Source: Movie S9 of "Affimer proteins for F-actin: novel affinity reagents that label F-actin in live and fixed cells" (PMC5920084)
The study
The authors test Affimers, small non-antibody binding proteins selected from a phage library screen against F-actin, as possible actin labels, and compare them with the existing probes Lifeact and F-tractin.

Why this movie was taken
It is one of five example FRAP (fluorescence recovery after photobleaching) recordings, one per probe. A live COS-7 cell at 37 °C expresses a fluorescent probe, shown in greyscale; brightness reports where the probe is. The supplement's list gives this movie as eGFP-Affimer 14; the main text numbers some other movies in a different order, so the probe is not fully certain (it could be TdTomato-F-tractin). A small rectangular region close to the cell membrane, marked by a faint outline, is bleached with full laser power, and the cell is then imaged at low power. Zeiss 880 confocal, single panel, 200 frames about 1 s apart; the clock (min:sec.ms, top left) runs from 0 to 03:19.905. Scale bar (top right) 2 µm.

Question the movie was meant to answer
Does the probe's fluorescence return in the bleached rectangle, and if so how quickly and to what extent?

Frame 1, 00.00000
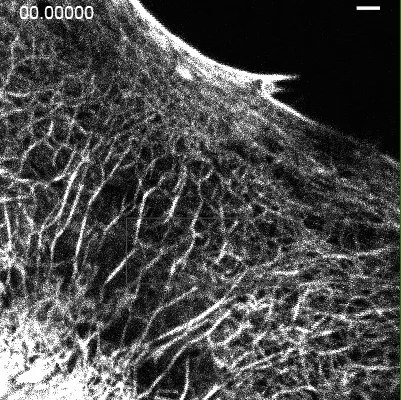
This COS-7 cell carries its actin as a thick bundle along its concave free edge, a few short spikes projecting from that edge, and a web of thin bundles and finer mesh through the flat interior. In cells generally, such concave edge bundles contain myosin and bear tension, while the mesh supports the membrane and continually remodels. The probe, probably eGFP-Affimer 14, does not build these structures; it decorates them, so brightness reflects filament density and probe occupancy together. The saturated area deeper in the cell is probably thicker cytoplasm holding more probe, bound or free.

Each probe molecule should cycle between filament and cytosol. Bleaching destroys fluorescence without necessarily removing the filaments, so dark probe must leave and bright probe arrive before signal returns. Free probe diffuses quickly; slower recovery would reflect unbinding, or replacement of the actin itself. If the same bundles reappear in place within seconds, probe exchange is the likelier explanation; a lasting deficit would suggest a tightly held fraction.

The cell now appears to be in its pre-bleach state: bundles run into the outlined rectangle without dimming at its border, and the mesh inside is labelled much like its surroundings. This provides the baseline for judging recovery.

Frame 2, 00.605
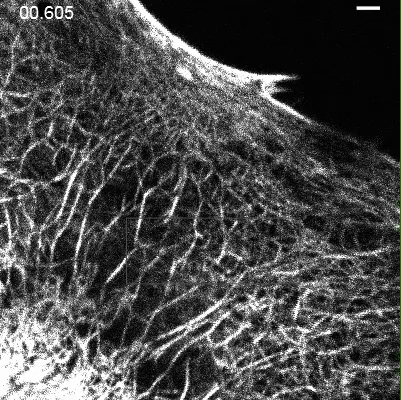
The cell is still in its unbleached state. The bundles and fine mesh inside the rectangle remain as well labelled as those outside, and the bundles still cross its border without dimming, so probe exchange has not yet been challenged.

Over about 0.6 s, the concave edge bundle, its spikes and the longer interior bundles hold their courses, while the finest links of the mesh look slightly different from one frame to the next. Some of that may be real jostling or remodelling of thin cortical filaments, but one pair of noisy scans cannot separate it from small focus changes or from noise at low probe counts.

The steadiness of the thicker bundles matters for the test: they can serve as landmarks. If they go dark together inside the rectangle while their continuations outside stay bright, bleaching of the probe would explain it far better than sudden loss of filaments.

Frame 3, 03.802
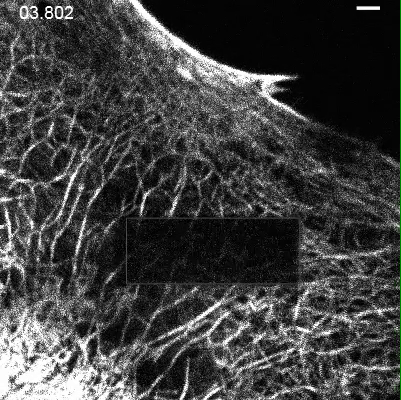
The laser has destroyed most of the probe's fluorescence in the rectangle, but probably not the actin beneath. Within the 3.2 s gap, bundles and mesh go dark together up to a sharp border, while their continuations just outside keep their courses and the edge bundle and its spikes hold their shape. Severed tense bundles would be expected to spring back or bend; these stubs stay aligned, and very faint traces of the old bundles persist inside. Those traces could be surviving probe or the first exchange.

Free protein of this size typically diffuses across several micrometres within about a second, so the deep, even darkness suggests that little bright free probe has entered, or that the bleach ended just before this scan. Some bundle segments immediately outside, notably beside the left border, are also dimmer, probably from stray bleaching light or from bleached free probe spreading out and exchanging onto them. This is the low point from which recovery can be judged.

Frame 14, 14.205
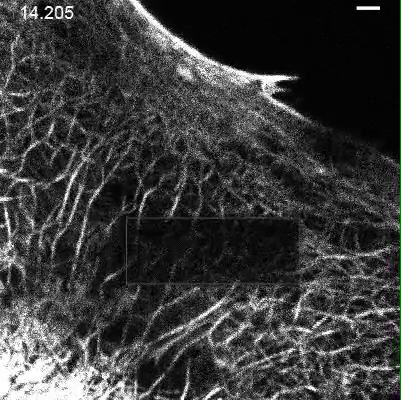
Most of the bleached probe is still in place on the filaments, and replacement has barely begun. About 10 s on, the rectangle remains far darker than its surroundings with a sharp border, though faint, broken bundle segments now show slightly better inside it. Several line up with bundles crossing the upper border, so the filaments evidently survived and bright probe is probably starting to bind them.

Ten seconds is ample for free protein to diffuse in, which weakens the idea that the earlier darkness only reflected a scan taken just after bleaching. Probably the bright free pool is small and bound probe leaves slowly. The border has not visibly blurred inward, so bundles are not carrying much bright probe across it by sliding.

Outside, thick bundles keep their courses while finer mesh links shift or fade. The mesh there also dims somewhat, perhaps from imaging bleaching or focus drift, so recovery is best judged against these neighbours.

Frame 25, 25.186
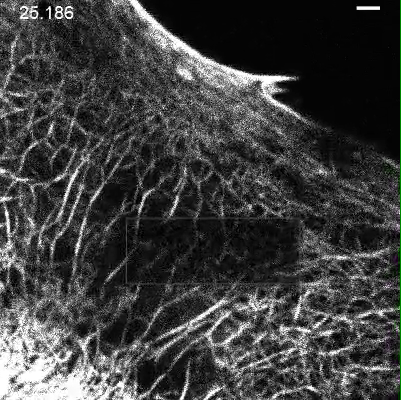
The probe is slowly repopulating the old actin bundles, but most binding sites in the rectangle still seem to hold bleached molecules. About 11 s on, thin bundle segments stand out a little better there: several continue downward from the upper border, others rise from the lower one, and the oblique bundle at the left border can now be followed across it. Because these segments align with unbleached bundles outside, the signal probably reflects bright probe landing on surviving filaments rather than new bundles being built. Actin turnover within those bundles could still contribute.

The gain is gradual and small, and the spaces between bundles remain dark, as expected if little bright probe is free and sites empty slowly. Faint segments also lie away from the borders, so exchange from the cytosol explains them better than sliding alone.

Outside, fine mesh links rearrange and some small loops sharpen while thicker bundles stay put. Thin-filament remodelling or slight focus changes could therefore account for some individual brightenings.

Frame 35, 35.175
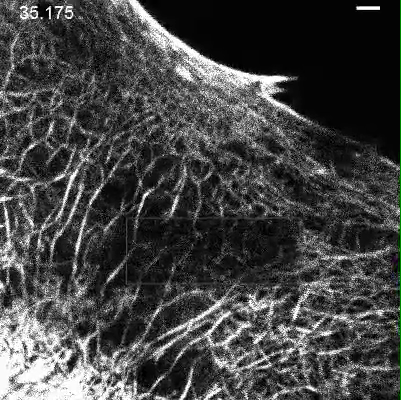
The probe is still exchanging slowly on a largely unchanged actin scaffold. About 31 s after the first dark scan, bright molecules mark more of the old bundles' length: one thin bundle can now be traced, faintly and with gaps, from below the rectangle up toward a labelled bundle at its upper border, and fragments of mesh show between bundles farther in. Signal there rises by about a fifth over these 10 s, but unbleached neighbours also brighten by about a tenth, almost back to their pre-bleach level, so a return to better focus supplies part of the gain. Judged against those neighbours, only about a quarter of the lost signal is back, and most sites probably still carry bleached probe.

In other work Lifeact recovers in lamellipodia with a half-time near half a second (PMC10976963); this probe apparently stays bound much longer. That brings its recovery closer to the time over which actin itself can turn over, so some signal could come from new filaments added within existing bundles.

Just below the rectangle, a thin bundle seems to bow into an arc toward its thicker neighbour. This could be local remodelling, or a filament that has only come into focus. The thicker bundles, edge bundle and spikes keep their positions.

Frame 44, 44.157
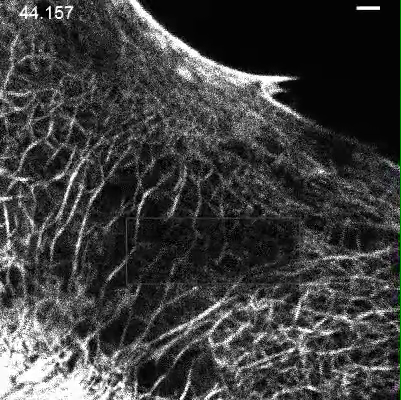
The probe is still being replaced slowly, with the gain concentrated on the old bundles. Over these 9 s the bundle crossing the left border becomes followable almost without a break, linking the bright segment above to the oblique one below. The thin bundle farther in also holds a clearer path through the rectangle. Bright probe binding to surviving filaments probably fills these gaps, although a small shift joining the two left segments is possible.

The spaces and fine mesh inside gain little. The unbleached mesh outside dims by roughly 12-17%, while the rectangle's total barely falls, so focus loss is hiding a small gain: about 30% of the lost signal is back when judged against these neighbours.

Just below the rectangle, the arc no longer reaches its thicker neighbour: its far limb fades and a straighter spur remains. The link may have been disassembled or pulled free, but it fades together with the rest of the field, so moving out of the focal plane explains it at least as well. The thick bundles and edge stay in place.

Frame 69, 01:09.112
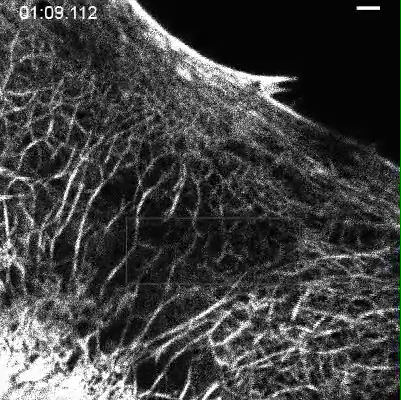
About 65 s after the first dark scan, bright probe still accumulates on the surviving actin, and recovery now reaches finer structures. The bundle at the left border is continuous, and the one farther in runs more completely from the labelled bundle above toward the lower border. Short mesh links around the dark gaps deeper in the rectangle also emerge. The region remains dimmer than its surroundings, with about 40% of the lost signal back, so many sites probably still carry bleached probe, consistent with slow, incomplete exchange.

A thin side link leaves the left bundle and extends inward. It is faint by about 48 s and clearer from about 57 s, so it builds up rather than flickers. A link ran inward from the same bend before bleaching, so this is most simply the old link regaining bright probe, although turnover of actin within it could contribute.

Below the rectangle, the spur left by the earlier arc is now short while its parent bundle persists; a faint arc was still traceable at about 57 s, so the thin filament probably moves or drifts in and out of view rather than being lost once.

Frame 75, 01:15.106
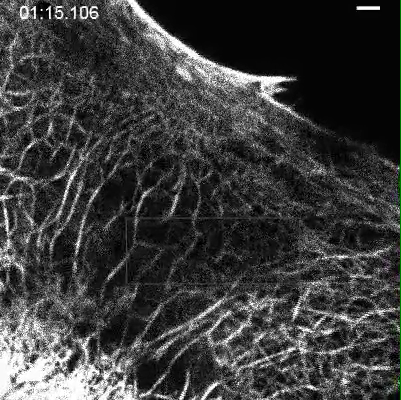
Exchange remains slow enough that 6 s adds little measurable signal: the rectangle is still clearly darker than its surroundings about 71 s after the first dark scan. Most of its sites probably still carry bleached probe, although unbleached cortex dims by up to a tenth over the same seconds, so focus drift could mask a small gain.

The side link from the left bundle stays attached at the same point in every scan, pointing toward the bundle farther in. That persistence makes it a real actin connection rather than chance noise, and its match to the pre-bleach link fits an old filament refilling. The left bundle keeps its bend at the junction; whether the link pulls on it cannot be told from a bend that stays the same.

Below the rectangle, the arc toward the thicker neighbour is visible again, so its earlier fading was probably loss of focus or a brief displacement, not permanent disassembly. Both recovering bundles hold their paths, as do the edge bundle and spikes, so bright probe is still reporting a stable scaffold.

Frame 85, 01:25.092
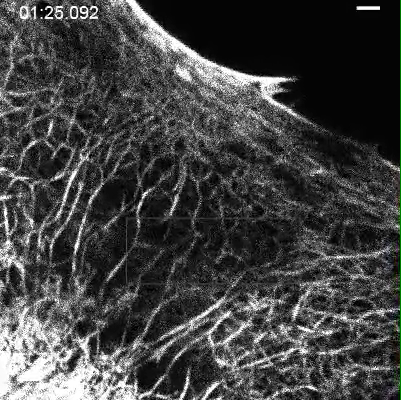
Bright probe continues to gain slowly on the old actin: about 81 s after the first dark scan, close to 45% of the lost signal is back. A mesh strand deeper in the rectangle runs more continuously from the upper border to its small branch point, and a short bundle that had seemed to stop at that border now continues faintly inside. These probably mark surviving filaments regaining probe. The unbleached field also brightens by about a tenth over these 10 s, so sharper focus contributes. The spaces and most of the mesh remain dark.

The side link on the left bundle stays visible throughout, with no lasting loss of brightness, so this connection outlasts the seconds over which its neighbours shift.

Over the same seconds, the left bundle bows inward by roughly 0.25 µm just inside the upper border, while its path above the border and the oblique limb below barely move. This suggests a local change in tension or attachment along that stretch rather than drift of the whole cell.

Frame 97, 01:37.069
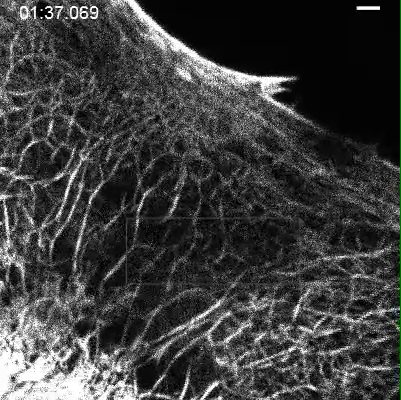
The actin around the rectangle flexes but keeps its connections, while probe recovery adds little. About 93 s after the first dark scan, a little under half of the lost signal is back; unbleached cortex dims by roughly a tenth over these 12 s, so the small raw loss inside is mostly focus or imaging bleaching. The recovered bundles and the deeper strand remain traceable, but the spaces and much of the mesh stay dark, consistent with much of the bleached probe remaining bound.

The inward bow of the left bundle near the upper border largely reverses, by about 0.2 µm, and its oblique lower limb swings a similar distance outward. The side link stays joined at the same bend, and the lower limb appears to curve into it. A bundle that moves one way and then back over some 20 s, with its junction intact, fits fluctuating tension or slipping attachments better than assembly or loss of filaments.

Just below the rectangle, the arc bends from the thin bundle toward its thicker neighbour and is clearer than at the last note, while the path up to the bundle inside becomes fainter; thin filaments there probably shift or cross the focal plane.

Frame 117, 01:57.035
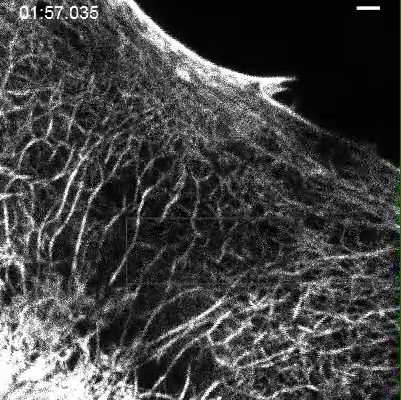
The actin bundle at the left border has straightened, consistent with tension being carried along its length. At the last note its oblique lower limb seemed to curve into the side link; by about 1:44 it joins the upper segment more smoothly, and by 1:57 its lower part has swung toward the rectangle by roughly half a micrometre. The thick bundle beside it barely moves, so this is local rather than whole-cell drift, probably from slipping attachments or myosin pull. The side link persists as a branch of unchanged strength, so the junction survives the movement.

About 113 s after the first dark scan, a little over half of the lost signal is back. The left bundle is almost as well labelled within the border as just outside, but its movement may have carried some bright probe in, so it is a poor measure of exchange alone. The thin bundle farther in also remains traceable and slightly clearer, while most mesh there stays dim.

At the cell edge, the notch between the two small spikes is filling: signal there rises by more than half over these 20 s, while nearby cortex brightens only about a tenth. Actin-containing cytoplasm or a thin web of membrane is probably advancing between them.

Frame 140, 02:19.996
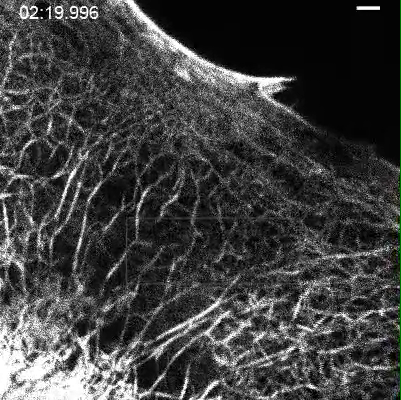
The actin bundle at the left border is bent again by its side link, so the straightening I described was only a passing state. Within about 6 s a kink returns at the same junction and persists to 2:20: the upper segment now runs steeply into it, while the lower limb swings back outward. A three-way junction of this shape suggests that the link now bears tension, probably from myosin or from attachment farther in, although slack in the lower limb could also contribute. Around 2:16 the link reaches nearly to the next bundle.

About 136 s after the first dark scan, that next bundle and the one beyond it are somewhat clearer inside the rectangle, and roughly 60-65% of the lost signal is back against unbleached neighbours, consistent with continued slow probe exchange on old actin. Most of the finest mesh remains dim.

Below, the arc flattens into a straighter strand. At the edge, the notch between the two small spikes keeps filling: its signal rises by about a third although the cortex beside it dims by about an eighth, so this is not focus. The lower spike also creeps toward the upper one, while the main edge bundle barely moves.

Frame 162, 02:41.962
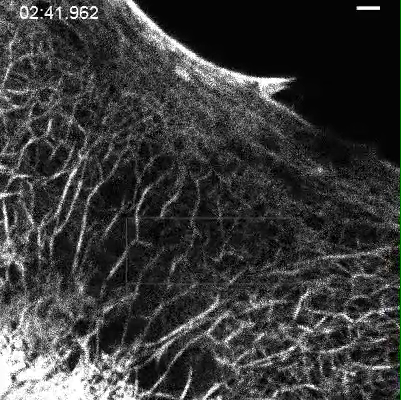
The probe shows no clear net gain over these 22 s, but this is not good evidence that exchange has stopped. About 158 s after the first dark scan, the same bundles are labelled inside the rectangle and its signal has fallen by roughly 15%; unbleached actin outside has dimmed by about 6-15% over the same time, so focus drift and imaging bleaching can hide a slow gain. About 60% of the lost signal is back, and some of the bleached probe is probably still bound.

Deeper in the rectangle, the branch point at the foot of the faint strand shows as a small arch. It follows the upper side of a loop present before bleaching and was already traceable in earlier scans, so this is an old structure carrying replaced probe rather than filaments newly joined.

The kinked junction at the left border holds its shape, as expected if pulls along its three arms are balanced. Below the rectangle, the strand that had flattened bows again, fitting slack that comes and goes. At the cell edge, the two small spikes are merging: the notch between them brightens by another quarter while the cortex beside it dims. The main edge bundle barely moves.

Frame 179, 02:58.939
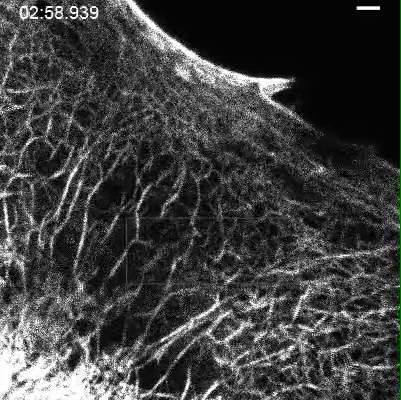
Bright probe now marks the surviving actin in the rectangle more completely, about 175 s after the first dark scan, but not all of this gain can be credited to exchange. The bundle farther in runs almost unbroken past the lower border, and the deeper strand joins its small arch more clearly. Over the last few seconds, however, fine mesh outside also sharpens, especially toward the edge bundle. No bleached pool is refilling there, so a small return toward the best focal plane is probably contributing. Even against these neighbours the rectangle has gained, with about 70-75% of the lost signal back, so slow exchange is probably continuing. Some fine mesh inside remains dimmer than its neighbours, so a long-lived bound fraction still fits.

The three-way junction at the left border keeps its kink. Below the rectangle, the strand bows further into a rounded arc, and the bundle farther in now appears to meet it, either by attachment or by overlap. At the edge, the two small spikes have become almost one wedge: the former notch is now nearly as bright as the lower spike, so actin and cytoplasm probably fill the space between them. The thick bundles and edge bundle barely move.

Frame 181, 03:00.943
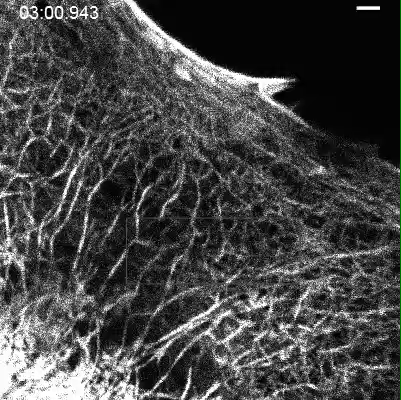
The actin scaffold probably changed little here; the focal plane most likely shifted. Between about 2:59 and 3:01, fine mesh sharpens together on both sides of the rectangle's border, and filaments running roughly parallel to the edge bundle show more clearly beneath it. Unbleached cortex brightens by 10-20% within these 2 s, as much as the rectangle itself. Assembly across so much cortex in that time is unlikely, and regions outside have no bleached pool to refill, so a plane crossing a slightly different height explains the gain better than exchange.

Inside the rectangle, the oblique filament between the two main recovering bundles also becomes easier to follow, together with strands completing the lower side of the deeper loop. I would not count either as probe exchange over this interval. They do show that focus had hidden some recovered actin: a sharper plane reveals that much of the old mesh already carries bright probe. The arc below also stays rounded, so its bowed shape is not just an effect of the plane. The kinked junction, thick bundles and main spike stay in place.

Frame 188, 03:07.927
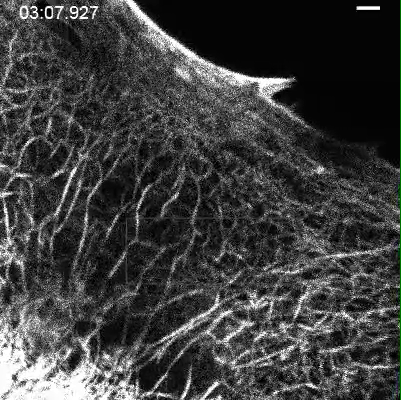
The actin scaffold holds while its fine mesh drops back out of view. Over these 7 s the mesh softens and dims on both sides of the rectangle's border, and so do the filaments beneath the edge bundle and the haze over the deeper cytoplasm. The thick bundles, edge bundle and main spike keep their courses. A further small focus shift, with some imaging bleaching, explains this better than disassembly across so much cortex.

Against that dimming, the oblique filament between the two main recovering bundles remains traceable in every scan, running past the lower border into a segment that leads toward the thicker cytoplasm. It is therefore a real labelled filament, although whether its probe arrived by exchange or with new actin remains open.

The kinked junction also persists, with the oblique lower limb curving into the side link, so the three arms probably remain mechanically connected. About 184 s after the first dark scan, the rectangle's spaces and fine mesh show no clear further gain, still consistent with slow, incomplete exchange.

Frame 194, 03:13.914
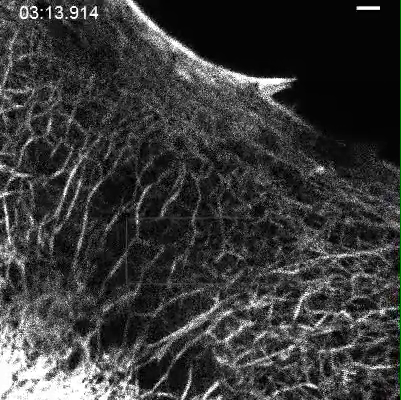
Probe recovery in the rectangle shows no clear further gain by about 190 s after the first dark scan, while the actin scaffold keeps its layout. Mesh softens on both sides of the border and the thin free edge beyond the spike dims, so continued focus drift and imaging bleaching probably mask any small exchange. The deficit still fits a long-lived bound fraction, but drift prevents calling this a true plateau.

The side link at the left border fades to a faint trace, yet the junction keeps its bend. If the link still bears tension, it has lost signal or focus rather than detached; a bend held by attachment to the membrane or other filaments would also explain this. The oblique filament between the recovering bundles weakens inside the rectangle, while its continuation just below stays well labelled. The left bundle's lower limb can be followed roughly 1 µm farther toward the thicker cytoplasm from about 3:11, probably an existing filament entering focus, though growth remains possible.

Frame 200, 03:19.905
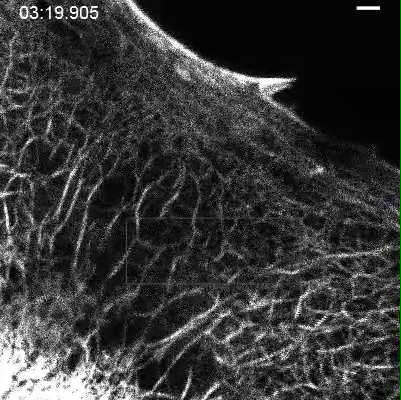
By the end of the recording, about 196 s after the first dark scan, the probe has returned slowly to roughly three quarters of the lost signal, judged against unbleached neighbours. The two main bundles and the deeper strand with its small arch are well traced inside the rectangle, while some finer mesh there stays faint. These last 6 s add no clear gain. Recovery on surviving bundles over minutes, without rapid filling from the cytosol, fits a probe that unbinds slowly; actin turnover probably contributes too. Focus drift and imaging bleaching prevent separating a permanently held fraction from exchange that is simply unfinished.

The side link at the left border can again be followed farther inward, on the same bent junction, which supports loss of focus or signal rather than detachment at the last note. The thin edge beyond the spike keeps dimming, and the two small spikes remain fused into one wedge. The thick bundles and edge bundle keep their layout, but not perfectly: since bleaching, bundles left of the rectangle have crept about 0.3 µm toward the edge, while the concave edge has receded by a similar amount. Opposite movements cannot be stage drift and fit slow contraction. The load-bearing scaffold still outlasts the slow exchange of its label.

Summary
This COS-7 cell carries actin as an edge bundle, thin interior bundles and a finer mesh, which the probe binds reversibly. Before bleaching (0–0.6 s), labelled filaments cross the rectangle's border without dimming. By 3.8 s the probe inside is dark while continuations outside keep their courses, so the filaments probably survive. Faint segments return by 14–25 s, and a thin bundle is traceable by 35 s. By 1:09–1:25 two bundles and some mesh links are clear. Judged against unbleached neighbours, about 20% of the lost signal is back at 25 s, 40% at 1:09, 50–55% at 1:57 and roughly 75% at the end. The focal plane wanders repeatedly, with sharp scans near 0:35 and 3:01–3:04 and dim ones near 2:42 and 3:17.

Recovery follows the old layout. The side link, kinked junction, oblique filament and deeper loop all existed before bleaching, so their return mostly reflects relabelling rather than new construction. Bleached probe probably leaves slowly and bright cytosolic probe replaces it, with some contribution from actin turnover. Meanwhile thin filaments bend and shift; interior bundles creep about 0.3 µm toward an edge that recedes by a similar amount, fitting slow contraction.

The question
Fluorescence returns, slowly and incompletely. Half of the lost signal is back at about 85–115 s, depending on which unbleached region is used for comparison, and roughly two thirds to four fifths by the end. Recovery had not clearly reached a plateau.

In the sister recordings, taking their listed labels at face value, half-recovery takes about 1–2 s for Lifeact, about 5 s for F-tractin and Affimer 6, and about 1 min for Affimer 24, so this is the slowest of the five. In other work a slow synthetic actin binder recovered on stress fibres with a half-time of 65 s, against about half a second for Lifeact in lamellipodia (PMC10976963), so slow unbinding is plausible. Actin in stress fibres can itself turn over with a time constant near 5 min (PMC9639824), so this movie cannot separate the two. One cell with wandering focus gives only approximate values, and the uncertain probe identity also limits the conclusion.

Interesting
1. Bundles become traceable before most mesh. Until about 1:37, however, bright and dim sites regain a similar fraction, about 45–50%, which favours better detectability of bundles over faster exchange there. Confidence is moderate. Normalised FRAP on each structure, with and without jasplakinolide to slow actin turnover, would test it.

2. The left-border bundle straightens around 1:57, then kinks again at its old junction by about 2:03, while the side link stays attached. This could be fluctuating myosin tension or slipping attachments. Confidence is good for the movement, low for the cause. Laser cutting of the side link, or acute myosin inhibition with a light-stable inhibitor, would test it.

3. The two small spikes at the edge fuse into one wedge. The notch between them brightens progressively from about 1:15 to 3:00, even while nearby cortex dims, and the lower spike creeps toward the upper. Membrane and actin probably advance between them. Confidence is good for the event, low for the mechanism. Z-stacks with a membrane marker would distinguish web advance from spike merging.

